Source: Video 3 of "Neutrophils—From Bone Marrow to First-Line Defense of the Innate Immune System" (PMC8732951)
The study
The authors review how neutrophils (PMNs) migrate and act in tissue, illustrated with films from their own in vitro chemotaxis assays.

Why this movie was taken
It illustrates myeloperoxidase (MPO), a granule enzyme. Human PMNs are embedded in a type I collagen matrix and exposed to a gradient of the chemoattractant fMLP; the gradient direction is not stated. Green is anti-MPO-APC antibody staining, used to show MPO released from cells. Red is not explained for this movie; in the companion videos it is dihydrorhodamine, reporting reactive oxygen species (ROS), and is probably the same here. The grey background looks like phase contrast. The large red or yellow discs are not identified. Single panel; the inset at top right appears to be an overview, with a yellow box apparently marking the field shown. The printed clock runs from about 0:42 to 4:35 (h:min), roughly 2.3 min per frame. Scale bar 100 µm.

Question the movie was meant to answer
Do the neutrophils release MPO in this assay, and when and where does the signal appear?

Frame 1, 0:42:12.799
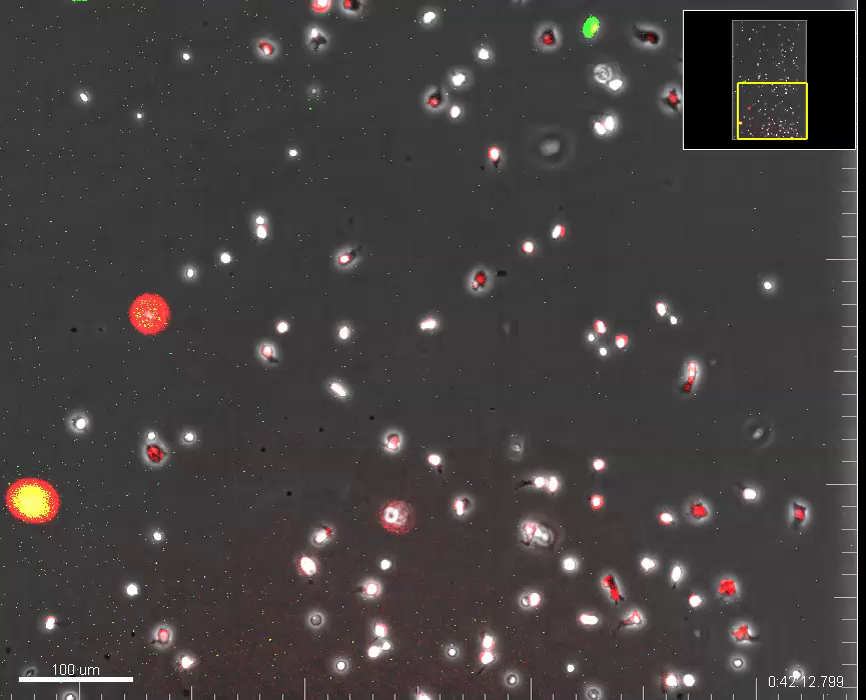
These human neutrophils sit in a collagen matrix where fMLP can act on formyl peptide receptors. In neutrophils generally, this receptor polarises the actin cytoskeleton for crawling and can also drive NADPH oxidase assembly and granule secretion. MPO is stored in azurophil granules, which are usually the hardest to mobilise; once released, or delivered to a phagosome, it uses hydrogen peroxide to make hypochlorous acid. Anti-MPO antibody should not enter intact cells, so its signal ought to mark enzyme that is secreted, surface-bound or exposed by membrane rupture.

At 42 minutes the population is already partly activated. Several cells are elongated or have drawn-out processes, consistent with polarisation, while others remain round. Many carry the probable dihydrorhodamine signal, strong in some and absent in others, which suggests that oxidant production varies from cell to cell. MPO staining, by contrast, is almost absent: one oval body near the upper edge, about 14 by 22 µm, is strongly labelled. The companion film of this same field (Video 2) shows a further signal, probably the DNA dye DAPI, on that body since its first minutes, so it is most likely a cell that died and exposed DNA and MPO before this movie starts. One rounded cell lies inside a diffuse oxidant-probe halo, possibly through spreading or leakage. The two large discs, one strongly positive in both channels, are far bigger than the neutrophils and cannot be counted as MPO release. So at this point ROS appears widespread without general MPO exposure.

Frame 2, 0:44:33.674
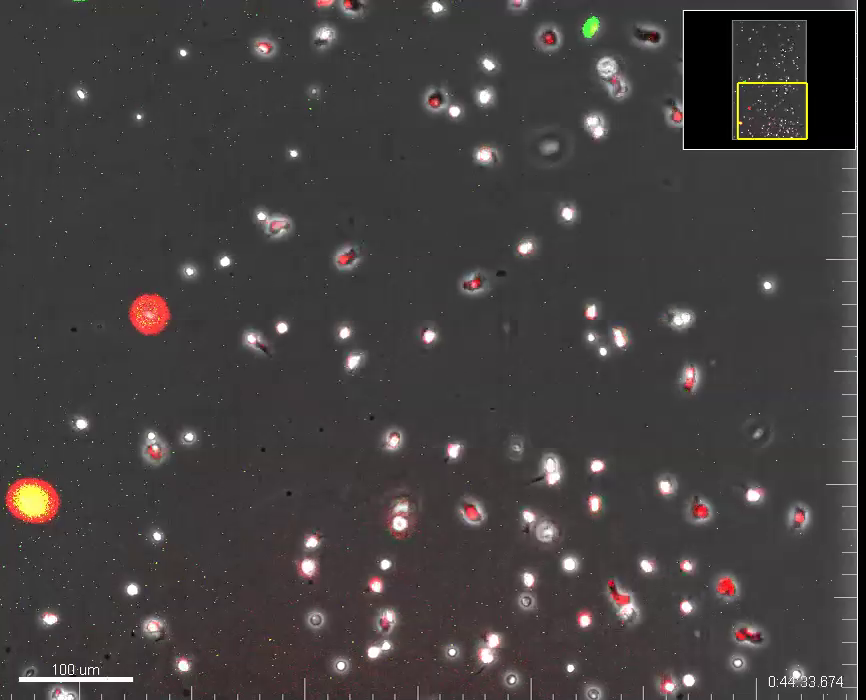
The neutrophils are actively crawling, and over these 2.3 minutes they show no new MPO exposure. Many shift by one or two cell lengths, up to roughly 20 µm, which fits fast amoeboid migration, probably driven by actin-rich fronts and myosin contraction at the rear. Their paths differ and no shared direction is clear yet. One bright cell in the lower centre pulls away from a ring-like neighbour that stays put, and an overlapping pair above it separates. Other small, round bodies do not move, so they may be resting, trapped or dead.

Some cells flatten and turn phase-dark as their probable oxidant signal becomes more obvious. Phase-bright rounding can mask that signal, so I would soften my earlier inference of cell-to-cell differences in ROS. The haloed object now resolves into two bodies, so it was probably not a single cell. Anti-MPO still marks the same stationary compact body, so migration and probable ROS production are proceeding without detectable new MPO release.

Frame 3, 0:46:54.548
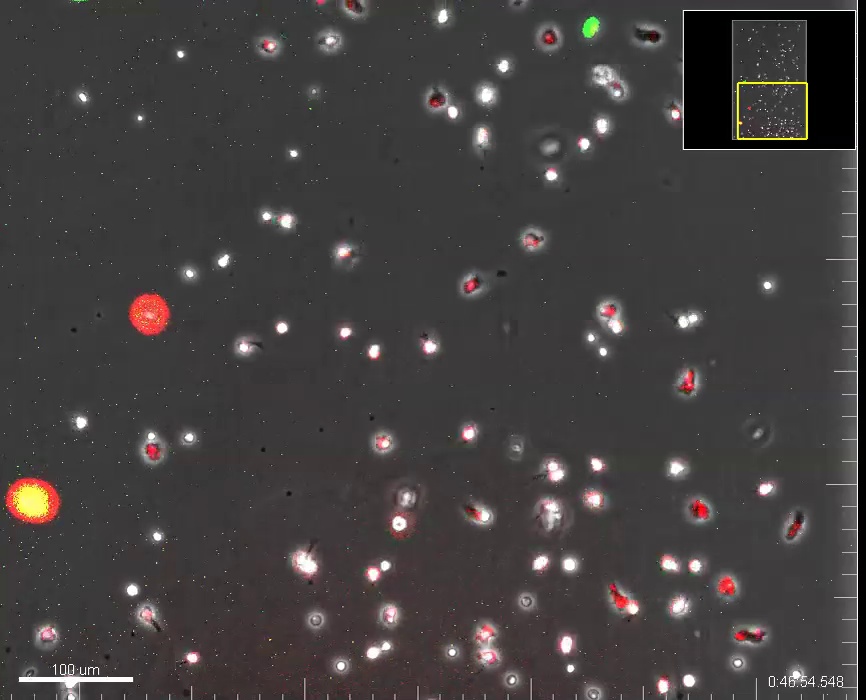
The neutrophils keep crawling and changing shape, still without visible new MPO exposure. One flattened, oxidant-positive cell in the central cluster elongates, with a phase-dark extension at one end and a compact bright body at the other. That fits repolarisation, probably through actin-driven protrusion and myosin contraction, though front and rear are not certain. Other cells shift by about 20 µm, near 9 µm/min. Several move away from the crowded end of the field, but others go the opposite way or stay, so chemotaxis is not established.

Contacts are also being remade: one cell comes to overlap its ring-like neighbour, while two higher up draw together. These could be chance meetings or local signalling.

In the haloed pair, the upper body moves off, and the diffuse probable oxidant signal stays around the stationary lower one. The halo therefore belongs mainly to that body, through leakage or defocus, without accompanying anti-MPO signal. Only the original compact body remains strongly anti-MPO-positive.

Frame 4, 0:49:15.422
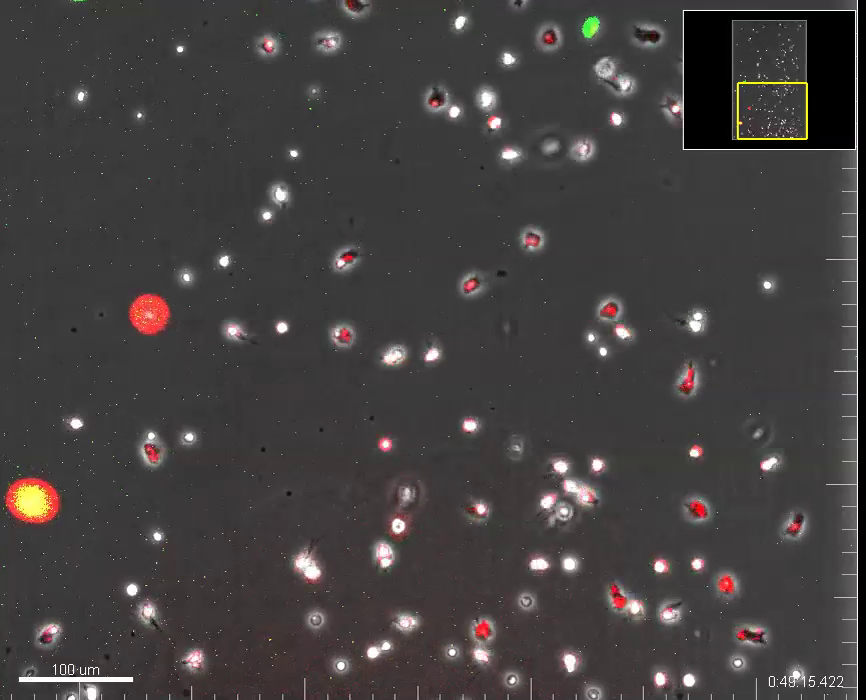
The neutrophils keep crawling, and their contacts prove short-lived. The cell that overlapped the ring-like body has moved clear, leaving that body in place. The cells around it have regrouped, with two now touching. This turnover fits chance encounters or brief adhesion; lasting swarm-like clustering is not evident.

Shape change runs both ways. Several rounded cells have flattened, turned phase-dark and revealed strong probable oxidant signal, while another has rounded and brightened. Switching within 2.3 minutes supports optical masking over sudden bursts of ROS, though some real change is possible. The elongated cell in the central cluster has shortened with little displacement, so its extension may have been an exploratory protrusion that failed to grip the collagen; this weakens my reading of repolarisation.

About 20 cells step more than 8 µm, split almost evenly between toward and away from the crowded end, so chemotaxis remains unproven. Anti-MPO still marks only the stationary oval body among the cells, so motility and probable oxidant production continue without visible new MPO exposure.

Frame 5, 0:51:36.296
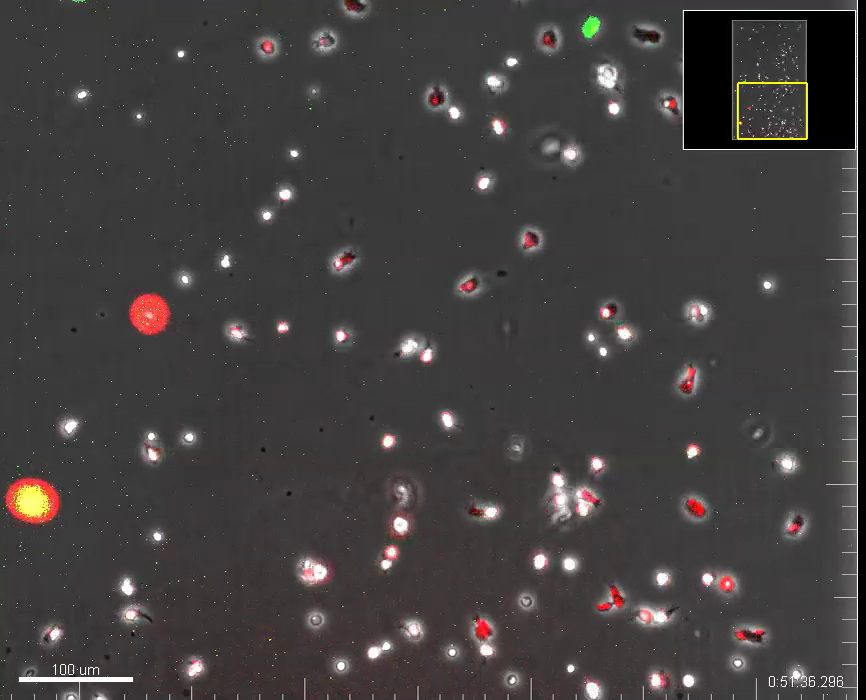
The neutrophils keep crawling and rearranging, still without new MPO exposure. Left of the central cluster, an oxidant-positive cell stretches: its bright body advances roughly 10 µm while a phase-dark portion trails. This fits a cell moving ahead of a rear that has yet to retract, though one image step cannot prove polarity. Lower down, an oxidant-positive cell now has a forked outline, either competing protrusions around collagen fibres or two overlapping cells. Its bright companion has apparently left and now abuts another neutrophil.

Contacts form as well as break: two cells left of centre come together, while the stacked pair near the haloed body resolves into two. In the cluster, the ring-like body loses its clean outline and becomes irregular phase-grey material with cells lying across it. Its ring one step ago and its blur now are what a cell lying above or below the focal plane gives when it changes shape or depth in the gel; nothing here points to rupture, and no anti-MPO appears there. Displacements still lack a common direction, and the only cell-like body with strong anti-MPO signal remains the original immobile one.

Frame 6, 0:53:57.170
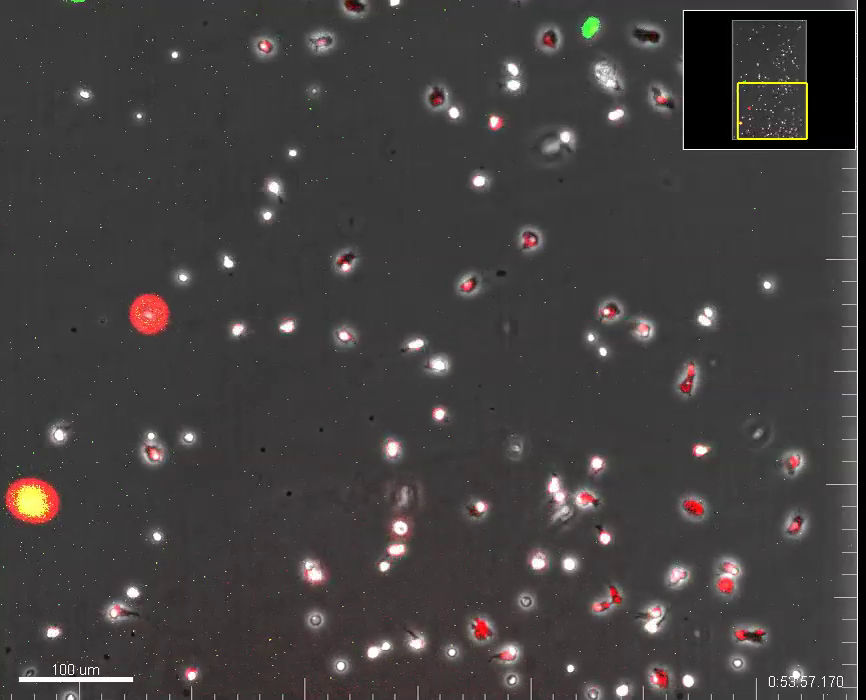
The neutrophils keep crawling, and one now leaves the central cluster, still without new anti-MPO signal. The bright lower member of the cluster's oxidant-positive pair has apparently moved about 30 µm away, near 13 µm/min, with a phase-dark process pointing back toward its former partner. That fits a trailing uropod, though its identity across one step is inferred. The irregular grey material beside it stays behind and looks more drawn out, but no MPO exposure accompanies it.

Left of the cluster, the stretched cell has shortened: its bright body returned roughly 10 µm toward the dark portion, which barely moved. This weakens my reading of that portion as a trailing rear; it may be an anchored or leading end. The forked outline persists, so either explanation remains open.

Contacts turn over again as the pair left of the elongated upper cell separates and another neutrophil comes up against the haloed body. Movement still lacks a shared direction, and motility alone is not bringing MPO into view.

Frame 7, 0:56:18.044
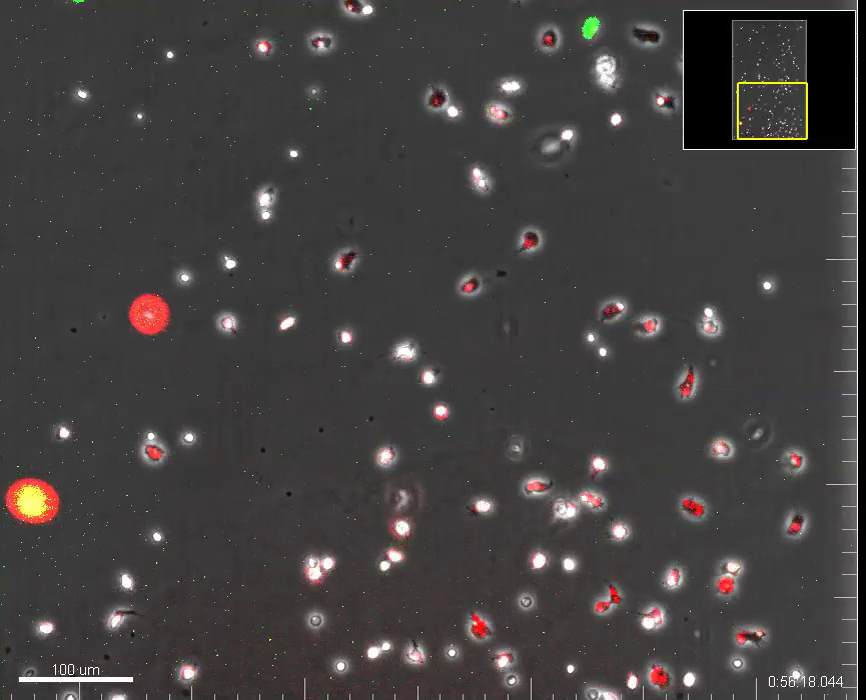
The neutrophils keep crawling, and the central cluster now loosens, still without new anti-MPO signal. The two bright cells above its ring-like body appear to have split up. One has probably moved roughly 15 µm to the cluster's left, flattening and revealing oxidant signal; the other now lies against the ring. That ring-like body is distinct again and the irregular grey material is less extensive. A cell that blurs and sharpens within minutes is probably shifting through the depth of the gel while neighbours pass over it, which explains the earlier blur without any membrane damage.

The cell that left the cluster last interval has moved another 15 µm or so and rounded up, its process toward the former partner gone. This supports that process having been a retracting uropod, probably pulled in by rear myosin contraction.

Elsewhere contacts turn over: two cells at upper left draw together, while the pair left of centre moves apart. The forked object remains forked. Paths still diverge, and the original stationary body is the only one in full view with strong anti-MPO signal, so migration and probable ROS production remain uncoupled from detectable MPO exposure.

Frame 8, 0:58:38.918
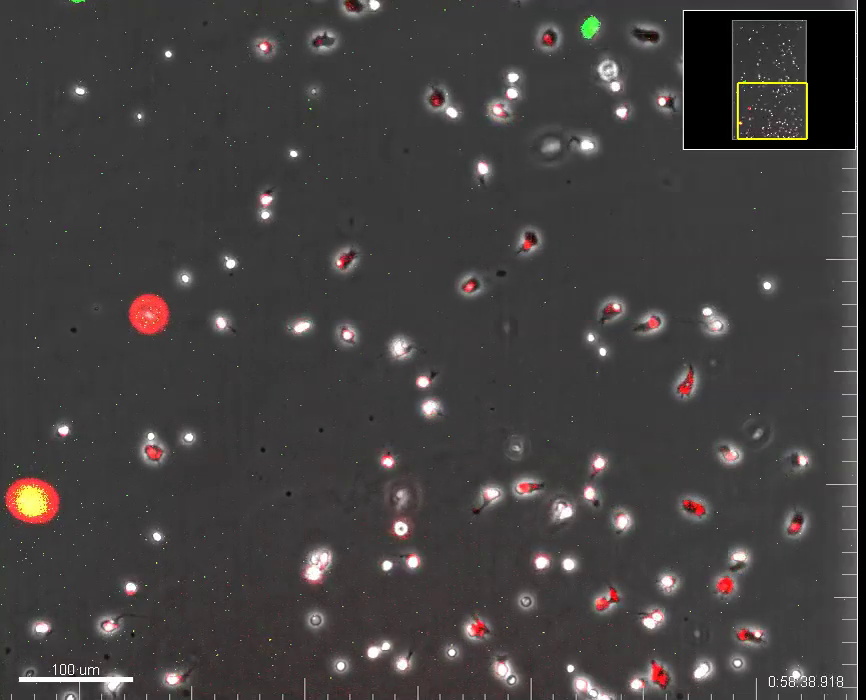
The neutrophils are crawling with clearer front-rear polarity, and still no new anti-MPO signal appears. Several cells now carry a thin phase-dark process pointing back along their displacement. The clearest is left of the central cluster: its body has moved about 12 µm up and away while its dark end barely moved. This is probably the same cell whose body recoiled earlier, so its dark end looks less like a leading edge and more like a rear still gripping collagen. Uropods that release late, probably awaiting myosin contraction and detachment, would explain this.

The flattened oxidant-positive cell that left the ring has rounded into a bright body with a dark process, which again hides much of its probable ROS signal. Other contacts dissolve, including the pair below the haloed body, where one cell moves off about 16 µm.

These polarised cells head in different directions, so they show motility without demonstrating a shared response to the gradient. Among neutrophil-sized bodies in full view, strong anti-MPO remains confined to the original stationary one.

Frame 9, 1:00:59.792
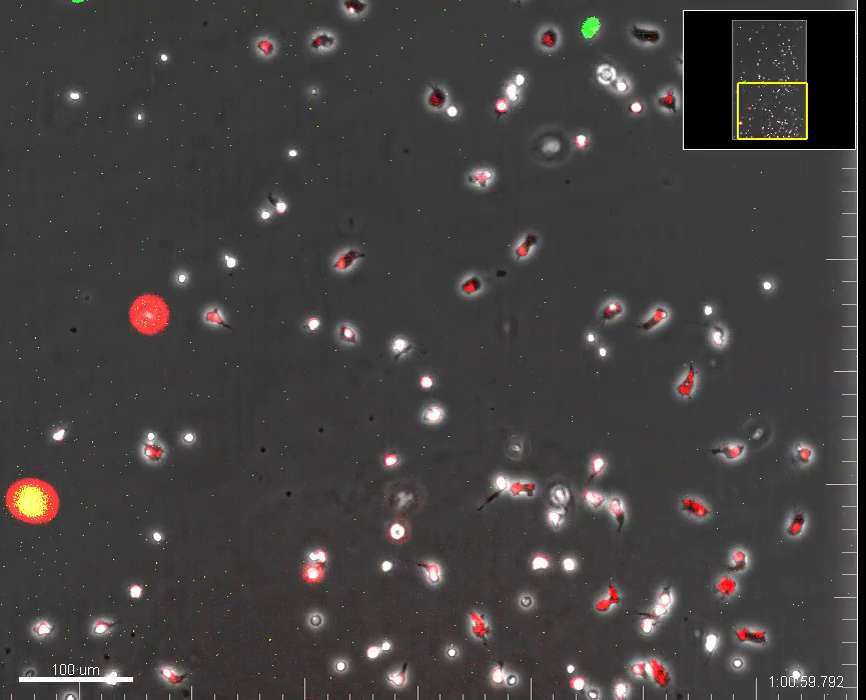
The neutrophils are crawling with rears that let go late, and no new anti-MPO signal appears. Left of the central cluster, the tethered cell has advanced another 13 µm or so while the tip of its dark process moved only a few micrometres, stretching the process to about 30 µm. A second step in the same direction strengthens the uropod reading: the rear probably still grips collagen while the front pulls ahead. Right of the ring-like body, a rounded cell has moved a similar distance and now trails a dark tail along its path, as expected for newly established front-rear polarity.

Contacts keep re-forming. The tethered cell meets its flattened, oxidant-positive neighbour, the bright cell over the ring shifts to its edge, and at lower right a third cell joins a pair. Meanwhile, the cell that left its partner below the haloed body travels another 20 µm.

These cells still head in different directions, and strong anti-MPO among neutrophil-sized bodies stays confined to the original stationary one, so neither polarity nor contact is accompanied by detectable MPO exposure.

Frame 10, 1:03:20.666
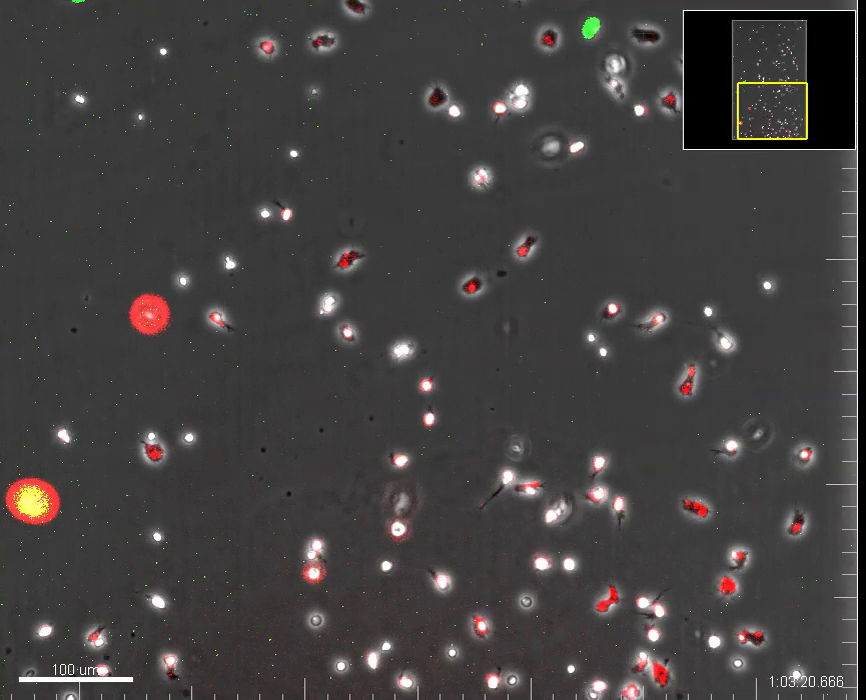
The neutrophils keep crawling, and their rears now behave in two different ways, still with no new anti-MPO signal. The tethered cell in the central cluster advances only about 8 µm, less than last interval, while its dark process tip moves 2-3 µm. The process stretches to roughly 36 µm and thins, so a rear still gripping collagen may be slowing the body, with too little myosin-driven detachment.

By contrast, the cell that left the haloed body moves about 11 µm and its tail follows by a similar distance, as expected if its rear releases in step with frontal advance. These two cells travel in nearly opposite directions, again giving no evidence of shared guidance by fMLP.

A broad, bright cell above the haloed body becomes compact and now shows an oxidant-positive rim, probably unmasked signal as much as new ROS. The ring-like body loses its outline again beside another cell, which fits a cell moving in depth within the gel as well as overlap.

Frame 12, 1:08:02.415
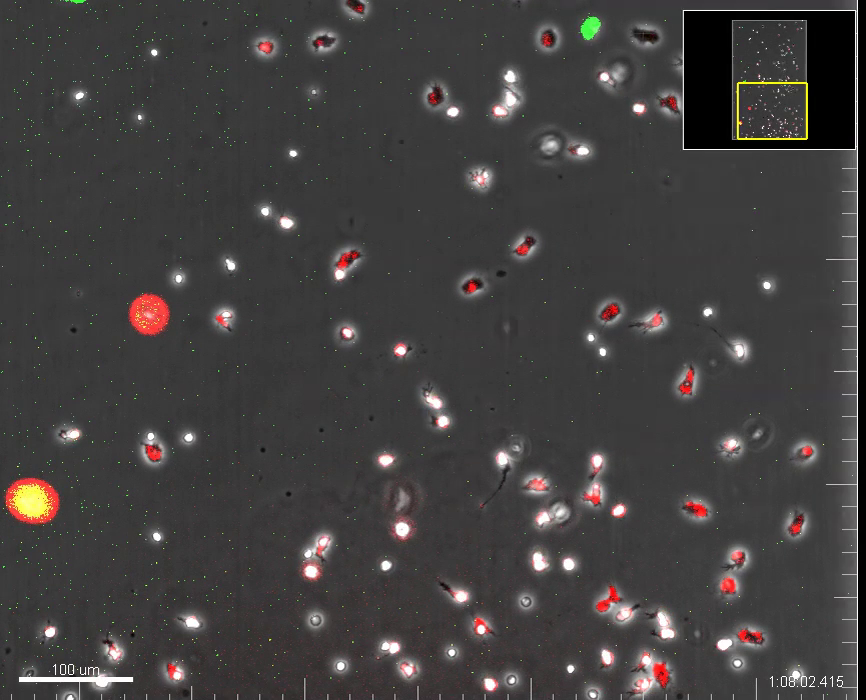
The neutrophils keep crawling in bursts against uneven grip, without convincing new MPO release. The tethered cell advances about 16 µm while its tail tip stays fixed, so the process curves and reaches roughly 46 µm. It now nears the faint ring-like body above it, and its slow pace suggests that a rear still stuck to collagen is acting as a brake.

The cell that left the haloed body rounds and creeps about 5 µm, then advances some 16 µm and trails a new tail, so it apparently loses and rebuilds polarity. Right of the cluster, another tailed cell moves forward, then returns toward its tail and rounds up. This corrects my reading of durable polarity there: its protrusion probably lost hold before its rear released.

Anti-MPO specks become more numerous in the matrix on the less crowded side. They do not outline neutrophils, so background noise is likelier than secretion, although dispersed soluble MPO cannot be excluded.

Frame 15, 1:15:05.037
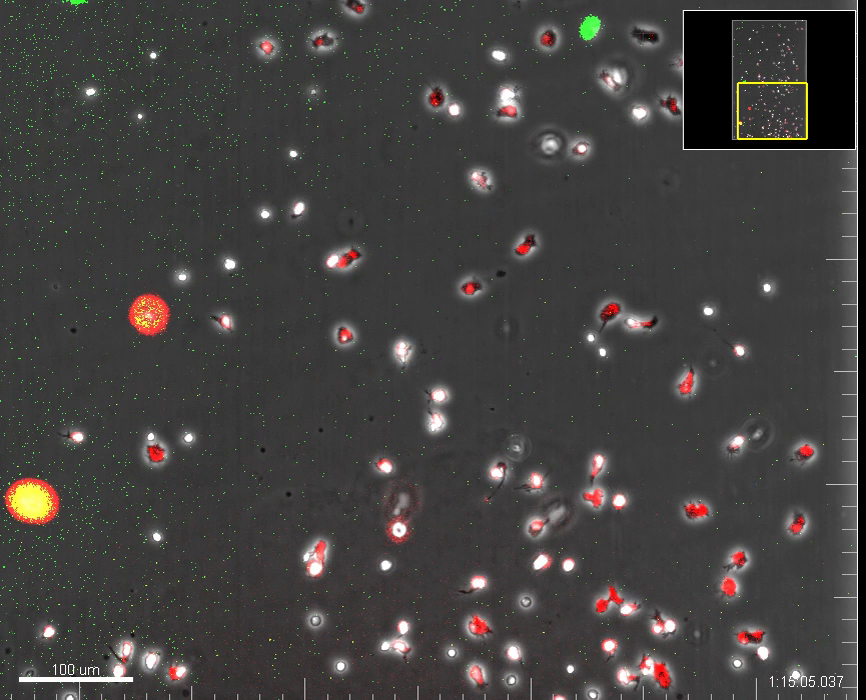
The neutrophils keep crawling while a faint anti-MPO signal spreads through the matrix around them. Over seven minutes it rises from the sparsely populated edge inward and stays weak where cells are densest. It outlines no neutrophils, and the smaller disc and the already labelled oval body brighten at the same time. A gain shared by such different, fixed objects points to rising background in this channel more than to local secretion; soluble MPO arriving from outside the field remains possible.

The tethered cell has recoiled about 12 µm while its tail tip came forward only about 6 µm. Its front probably lost hold under tension before the rear fully released. Lower down, a tailed cell instead pulls ahead, then turns and trails its process along a new axis, showing that polarity can be rebuilt quickly.

Single steps have looked directionless, but the sum does not. Of 43 tracks that have carried a cell more than 15 µm from its start since 0:42, 31 end nearer the crowded side, across the channel. In this laboratory's assay the fMLP gradient lies along one image axis and migration favours it (PMC8589351), so weak chemotaxis is plausible, although its direction here is not stated.

The blurred ring-like body lies beside an oxidant-positive cell joined to it by a dark strand, still without anti-MPO.

